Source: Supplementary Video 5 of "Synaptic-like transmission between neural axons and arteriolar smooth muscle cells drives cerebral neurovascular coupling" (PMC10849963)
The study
The authors ask whether axons contact and signal to the smooth muscle cells of brain arterioles, using electron microscopy, co-cultures and imaging in living mice.

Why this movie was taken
It is a test in a dish. Mouse cortical neurons are co-cultured with vascular smooth muscle cells (vSMC), probably primary mouse pial cells, though a human brain line was also used. The neuron carries ChR2, a light-activated channel; both cell types carry the calcium sensor GCaMP6s (brighter when calcium rises). 488 nm light both activates ChR2 and excites GCaMP6s. Labels mark the neuron, the vSMC and "Laser 488nm on". The opening view is red and green: green is probably GCaMP6s, red a tdTomato or mCherry tag (the paper is inconsistent). The later view is false colour, probably blue low and red high. Small green and white dots are probably measurement points. Single panel, spinning-disk confocal; the clock runs from 0 to about 29.5 min. Scale bar 30 µm.

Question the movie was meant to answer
Does calcium change in the neuron or the smooth muscle cell under 488 nm light, when, and where?

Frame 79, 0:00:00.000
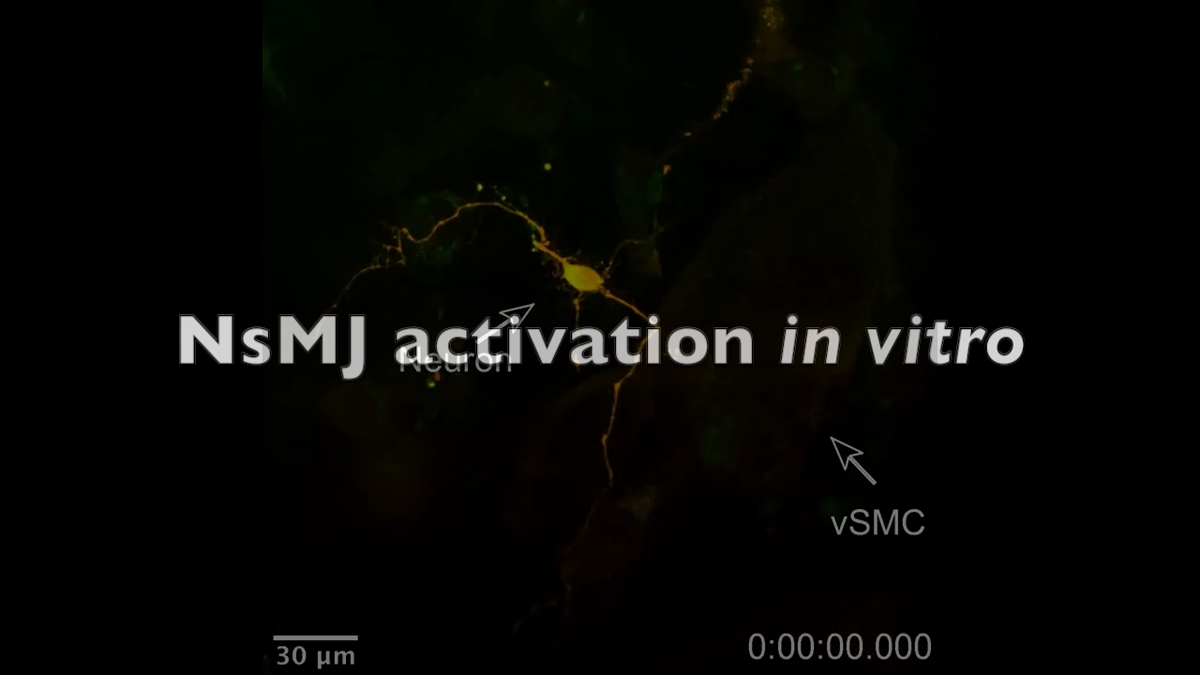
This culture reduces the neuron-arteriole connection to two cell types. A cortical neuron extends thin, branching processes from a compact soma about 15 µm long, and one process runs to the edge of a vascular smooth muscle cell, which is spread so broad and flat that it appears only as a faint sheet. In general, ChR2 admits cations when lit, depolarising the neuron; voltage-gated calcium channels then open, raising calcium in the soma and triggering transmitter release from axonal swellings. If the muscle cell has matching receptors at a contact, its calcium could rise through membrane channels or release from internal stores, and in an intact arteriole that would drive actomyosin contraction. The experiment asks whether calcium follows this route from neuron to muscle.

For now the neuron looks intact, with a smooth soma and continuous main processes, and it carries both the tag and probably GCaMP6s strongly. The muscle cell is dim, consistent with low resting calcium, weak sensor expression or simply its thinness. A beaded process enters from another, unseen cell or is a degenerating neurite. One still frame under a title overlay cannot show activity or prove a synapse. Because 488 nm light also drives ChR2, imaging GCaMP6s may itself stimulate the neuron, so a truly unstimulated baseline may be unavailable.

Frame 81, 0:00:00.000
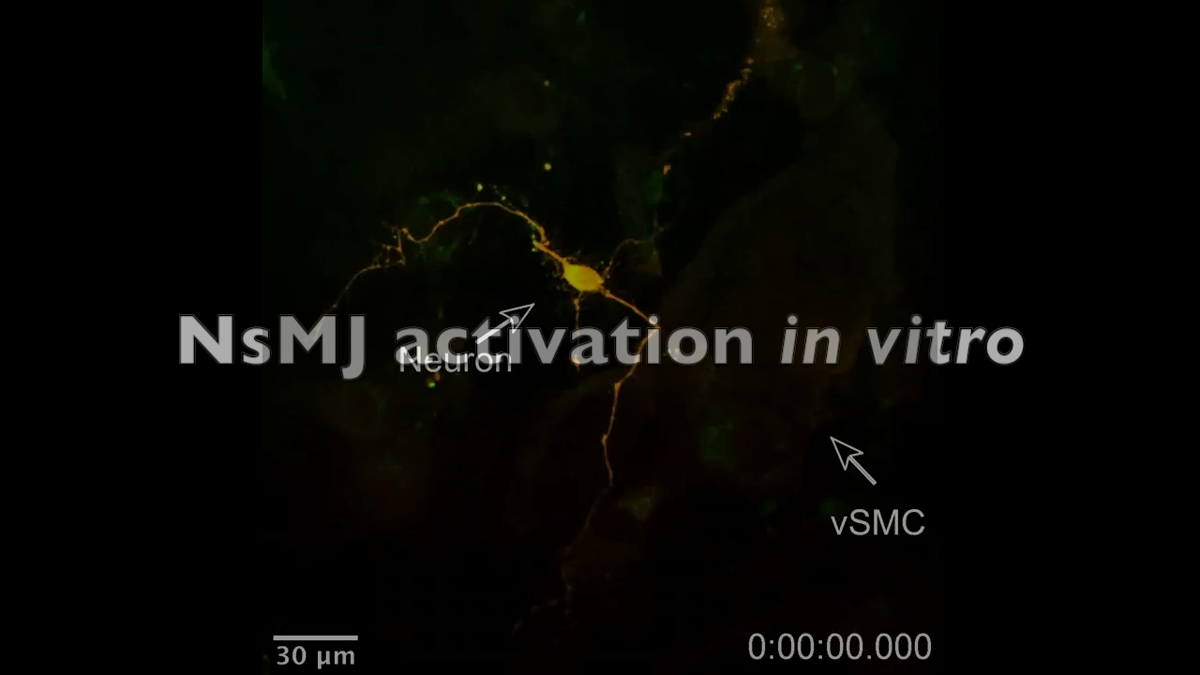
The neuron and the muscle cell have not visibly changed, and the clock still reads zero, so no biological time has passed. The soma, its processes and the faint muscle sheet keep the same form, and the slight overall brightening comes with the fading title, so it should not be read as a calcium rise.

The same still view suggests that the two signals are shared unevenly within the neuron: the probable GCaMP6s signal looks somewhat stronger relative to the tag in the soma than along the neurites. That could reflect how the two proteins fill each compartment, or a difference in resting calcium, but the tag is close to display saturation in the soma, which by itself would exaggerate the ratio. Calcium responses will therefore have to be judged as changes within each compartment over time, not by comparing soma with neurite or neuron with muscle cell.

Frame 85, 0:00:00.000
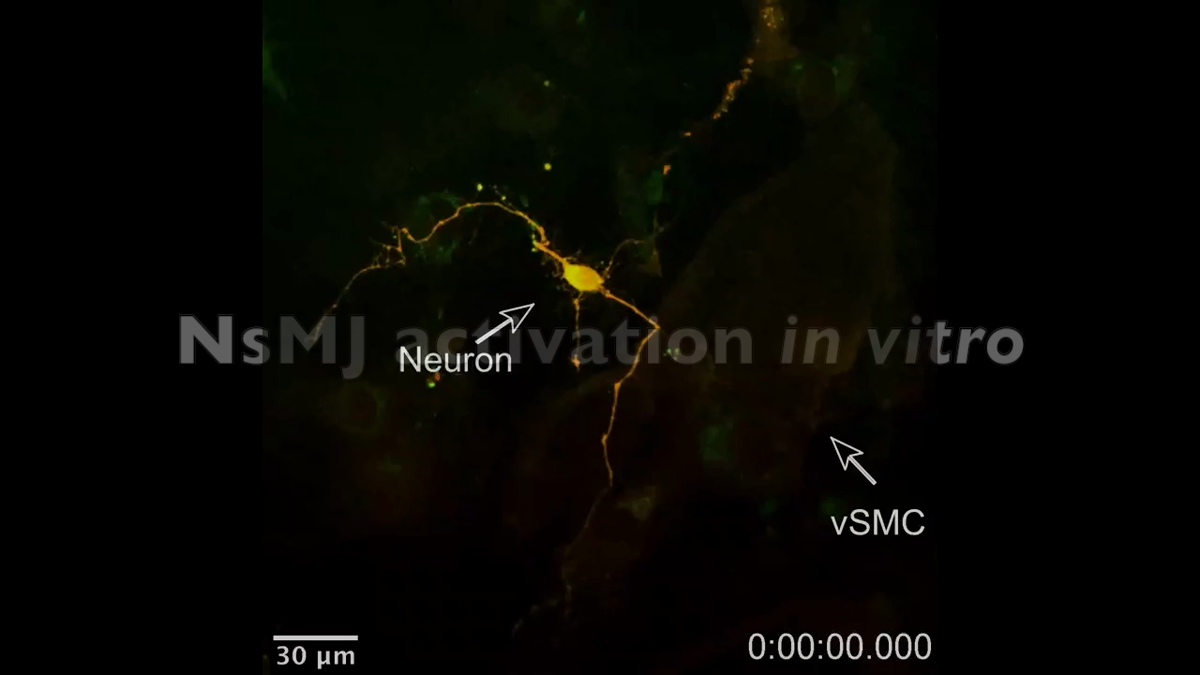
The neuron and the muscle cell show no calcium response yet: the clock still reads zero, and the whole scene brightens together as the title fades, so this is the same resting state seen more clearly.

The clearer view helps define where signalling could occur. About 30 µm from the soma, the neurite reaches the near margin of the muscle cell, bends sharply and continues away rather than visibly spreading over the cell. Growing neurites often turn where adhesion or the substrate changes, so the bend may record an encounter with the muscle cell's edge, but this is a guess from its finished shape. If the two membranes touch there, the bend is a plausible place for local transmitter release. Light microscopy cannot show whether they are joined or simply overlap, and the neurite's identity as an axon is also unproven. A muscle calcium rise starting near this margin, after one in the neuron, would support transmission there.

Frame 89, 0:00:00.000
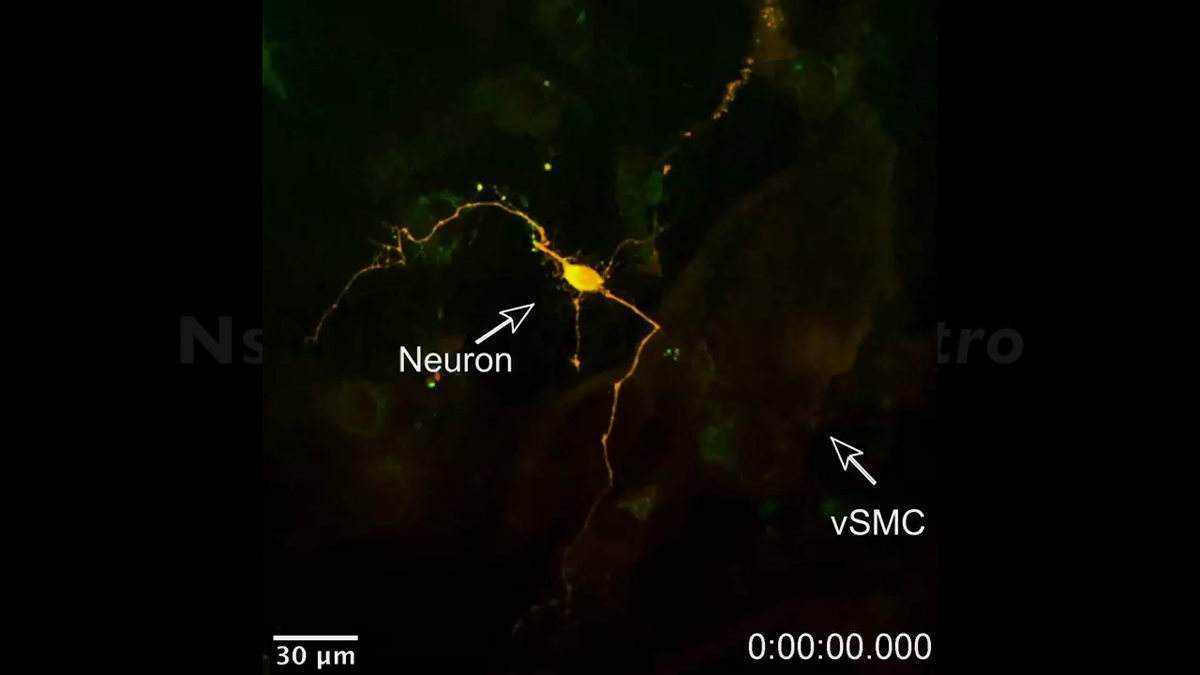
The neuron and muscle cell are still in the same resting state: the clock has not left zero, and the small brightening follows the fading title, so no calcium response has begun.

With the title nearly gone, the neuron's longer process can be followed past a cluster of short side branches to its thin tip, well away from the labelled muscle cell. The opposite process, after its bend at the muscle margin, seems to run across a second faint, flat area with a curved edge. This qualifies my earlier note that it simply continues away: it may cross another spread cell, or a further part of the same one, so the bend is not the only possible contact.

A dim neighbour shows a ring of signal around a darker centre, probably cytoplasm around a nucleus that excludes GCaMP6s. Other cells may therefore report calcium too, and could serve as a comparison if they lack contact with this neuron.

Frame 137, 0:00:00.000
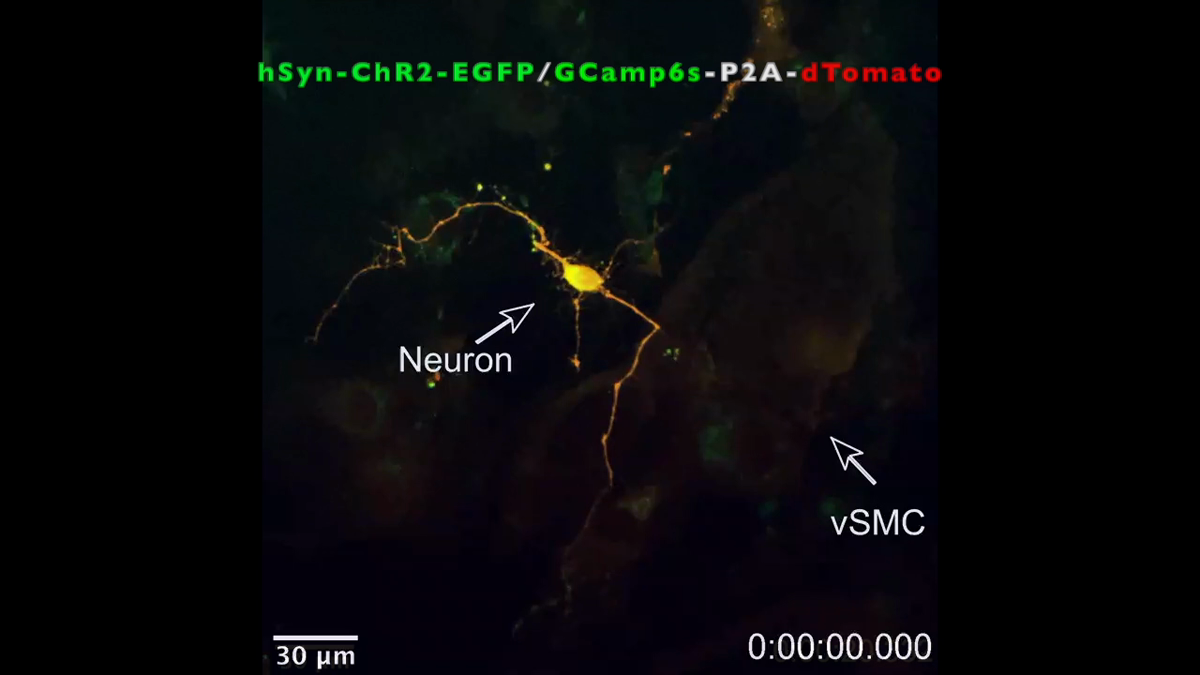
The neuron and muscle cell remain in the resting state: the clock has not moved, and the faint background tint in this frame is the start of a change of display, not a calcium rise.

The new label clarifies the molecular logic. hSyn, a promoter active mainly in neurons, drives ChR2 fused to EGFP, so 488 nm light should depolarise the neuron directly and the muscle cell only indirectly, provided the promoter does not leak. GCaMP6s is made with dTomato from one transcript, and P2A separates them into two proteins in roughly equal amounts. The muscle cell's faint, dTomato-weighted signal would fit weak expression with low resting calcium, although autofluorescence is possible.

This corrects my earlier reading of the soma: its stronger green signal may include ChR2-EGFP, some of it still in the secretory pathway, and need not reflect calcium. EGFP does not report calcium, so this fixed signal would make fractional GCaMP6s rises in the neuron look smaller.

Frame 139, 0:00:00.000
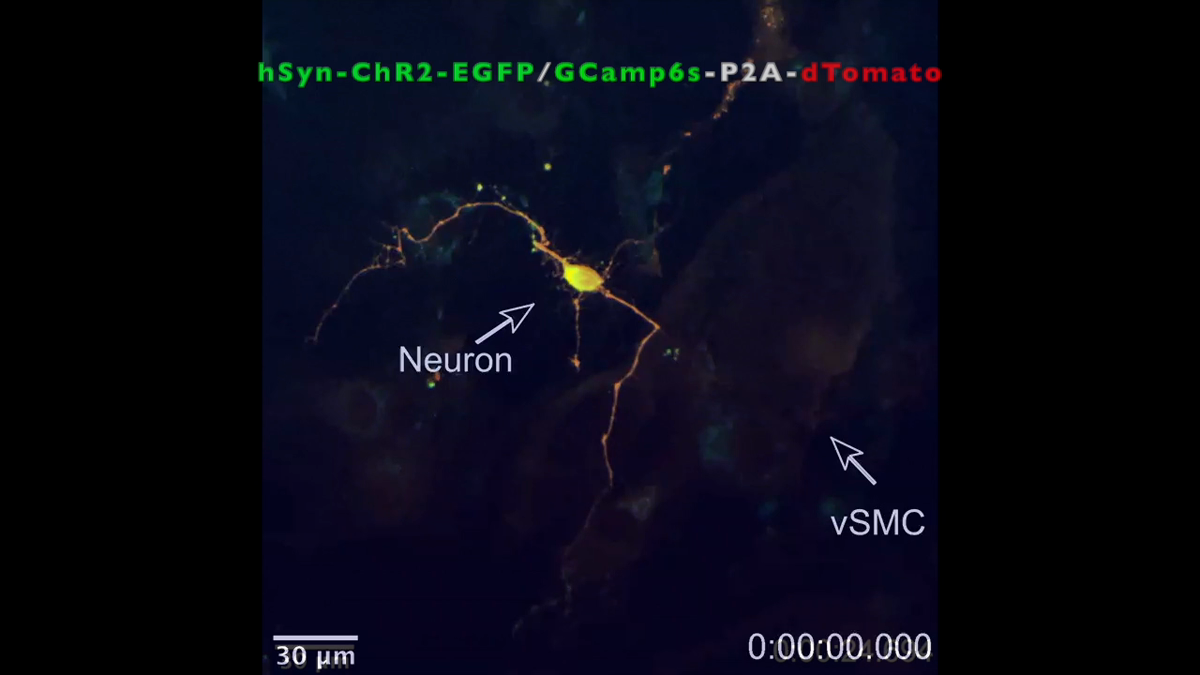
The neuron and muscle cell show no calcium response. The tint deepens equally over cells and cell-free areas, as expected when the still view dissolves into the false-colour recording, while the soma and neurites keep their form.

A second clock showing through behind the zero reads roughly 24 s, so the calcium record probably picks up there rather than at time zero. That gap matters because the steps differ greatly in speed: in other neurons ChR2 opens within milliseconds and GCaMP6s brightens within a few hundred milliseconds, whereas receptor-driven calcium release in smooth muscle often takes seconds. If 488 nm light was already on during the missing seconds, the neuron's first rise could be over, and the first false-colour frame might show an already stimulated neuron rather than rest. The muscle cell's slower response would more likely still be catchable. When the "laser on" label appears should help settle this.

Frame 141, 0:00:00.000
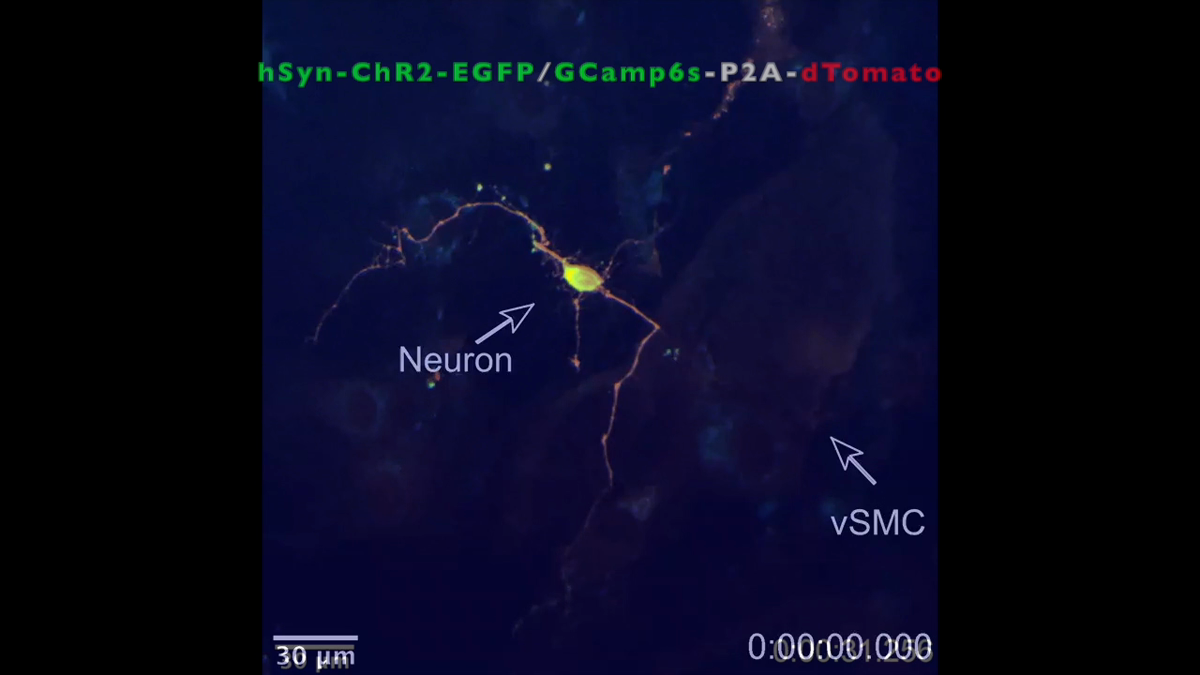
The neuron and muscle cell show no calcium response that can be separated from the dissolve: the tint deepens over cells and bare areas alike, and the soma and neurites keep their form.

The clock showing through has moved from about 24 to about 31 s, so the false-colour recording is already running beneath the still. This corrects my last note: the record may begin at or near zero, with its early seconds hidden by the dissolve rather than missing. A brief calcium transient in the neuron could therefore pass unseen here.

The dim cell alongside the neuron's longer process has a greenish signal with little dTomato. Cells making GCaMP6s-P2A-dTomato should carry both proteins, so this cell's glow may be autofluorescence, for example from flavins, or stray EGFP. That weakens my earlier suggestion that such neighbours could serve as calcium-reporting comparisons; a later change in their signal would be needed to support it.

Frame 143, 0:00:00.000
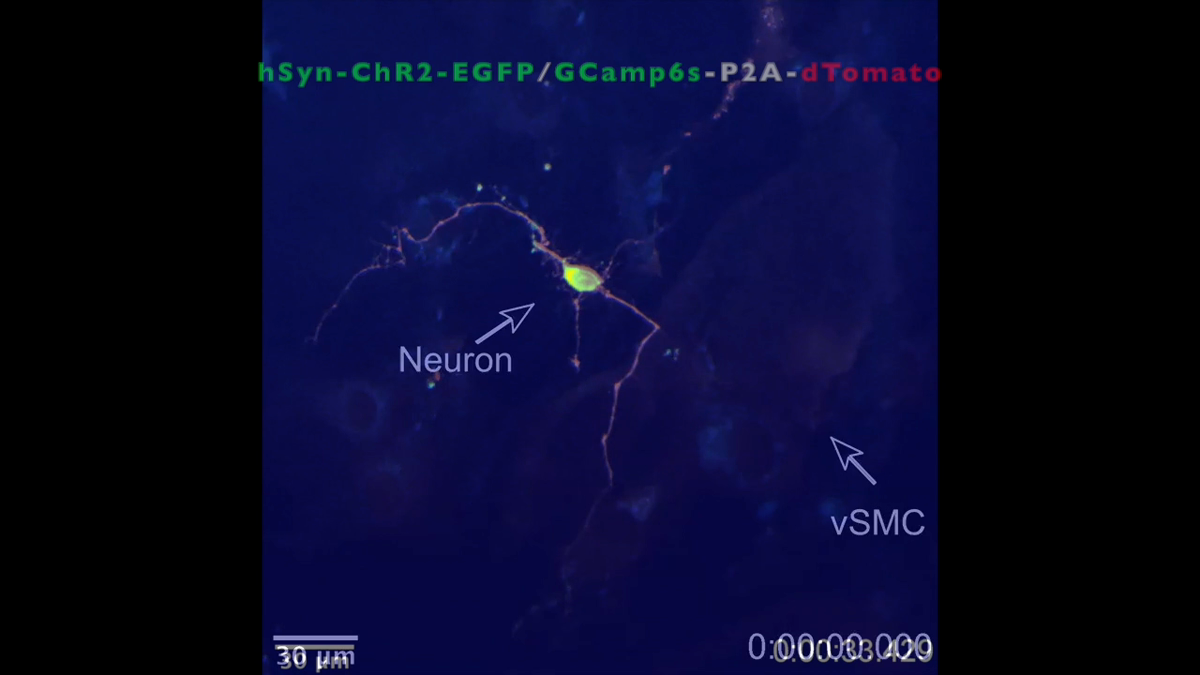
The neuron and muscle cell show no calcium response. The neuron's soma, neurites and cluster of side branches keep their form, and the deepening tint covers cells and bare areas alike, so it is the dissolve. The false-colour layer, probably low across the field, adds no warm patch over the muscle cell, so a large calcium rise there is unlikely at about 33 s, though a small one could be hidden.

The underlying clock has advanced about 2 s, from 31.3 to 33.4 s, so the recording is sampled at least about that often here. In other neurons, GCaMP6s signals from brief firing fade within a few seconds, so sampling that coarse could blur single bursts but should capture sustained ChR2-driven calcium entry. It could also order a neuronal rise before a muscle rise if the delay is several seconds, but could not time synaptic transmission itself.

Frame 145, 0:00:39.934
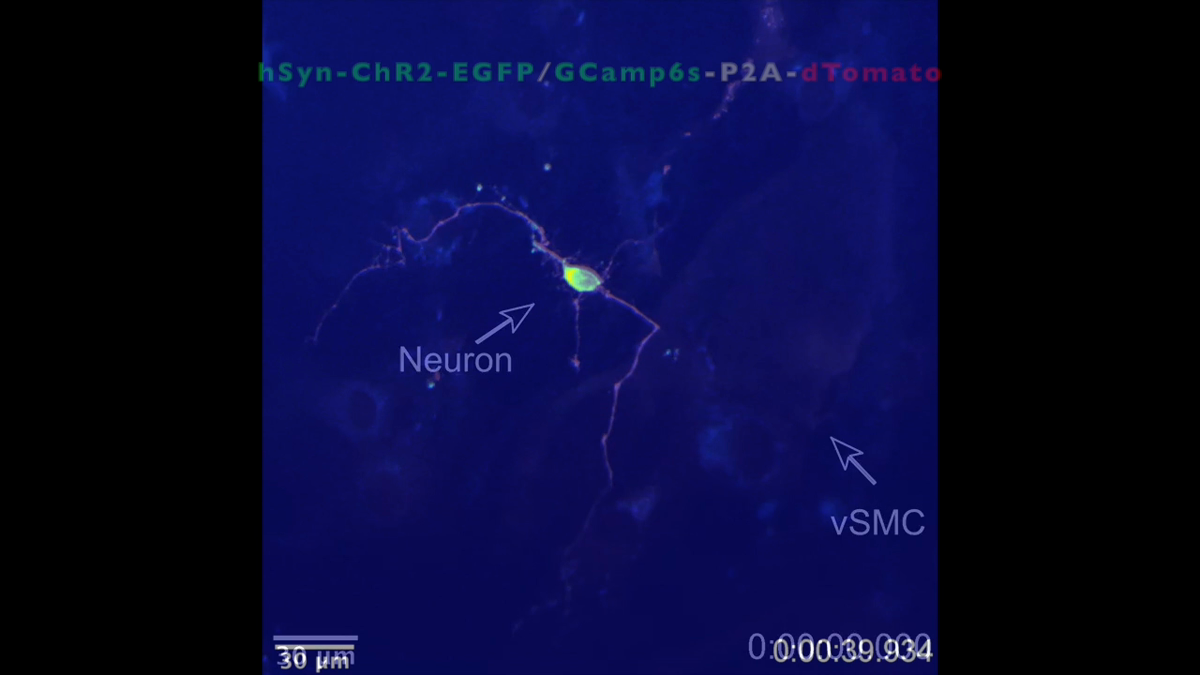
The neuron and muscle cell still appear to be at rest, with no calcium rise that can be told apart from the dissolve. Over the 6.5 s since the last view, the soma stays the strongest source, the neurites keep their course and no warm patch forms over the muscle cell. A sustained muscle response is therefore unlikely so far, though a small or brief one could be missed.

As the still fades, the neurites dim with its dTomato signal while the soma stays strong. The false-colour recording probably gets little light from these thin processes, which hold little GCaMP6s and sit at low resting calcium. Calcium entry along a neurite or at a possible contact may thus be hard to see unless it is large, leaving the soma as the main readout of neuronal activation. No "Laser 488nm on" label has appeared, so this stretch may serve as baseline, although exciting GCaMP6s could already be driving some ChR2.

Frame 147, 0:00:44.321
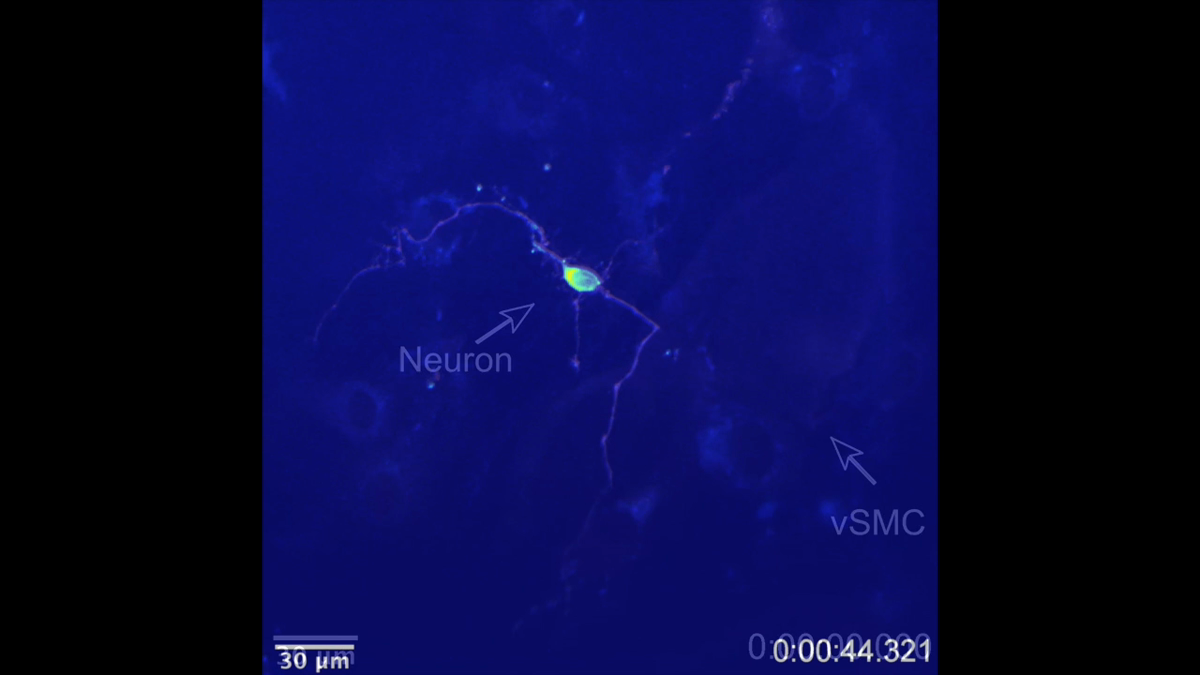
The neuron and muscle cell still show no calcium rise. Over these 4.4 s the soma and neurites hold their form, and no warm patch appears over the muscle cell or near the neurite's bend. The neurites' further dimming follows the loss of the still's dTomato signal, not falling calcium.

Within the soma, signal is highest at the pole where the longer process leaves and lower toward the other end, as it was in the previous view. A steady difference like this is more likely anatomy than a calcium transient: GCaMP6s is largely kept out of the nucleus, and that pole probably holds thicker cytoplasm, perhaps with Golgi carrying ChR2-EGFP. A neuronal response should therefore be judged by how far the soma rises above this uneven baseline.

Several dim neighbours now show rings around dark centres, probably cytoplasm around nuclei. Their signal persists in the false-colour recording, but without a change in it, autofluorescence remains as likely as GCaMP6s.

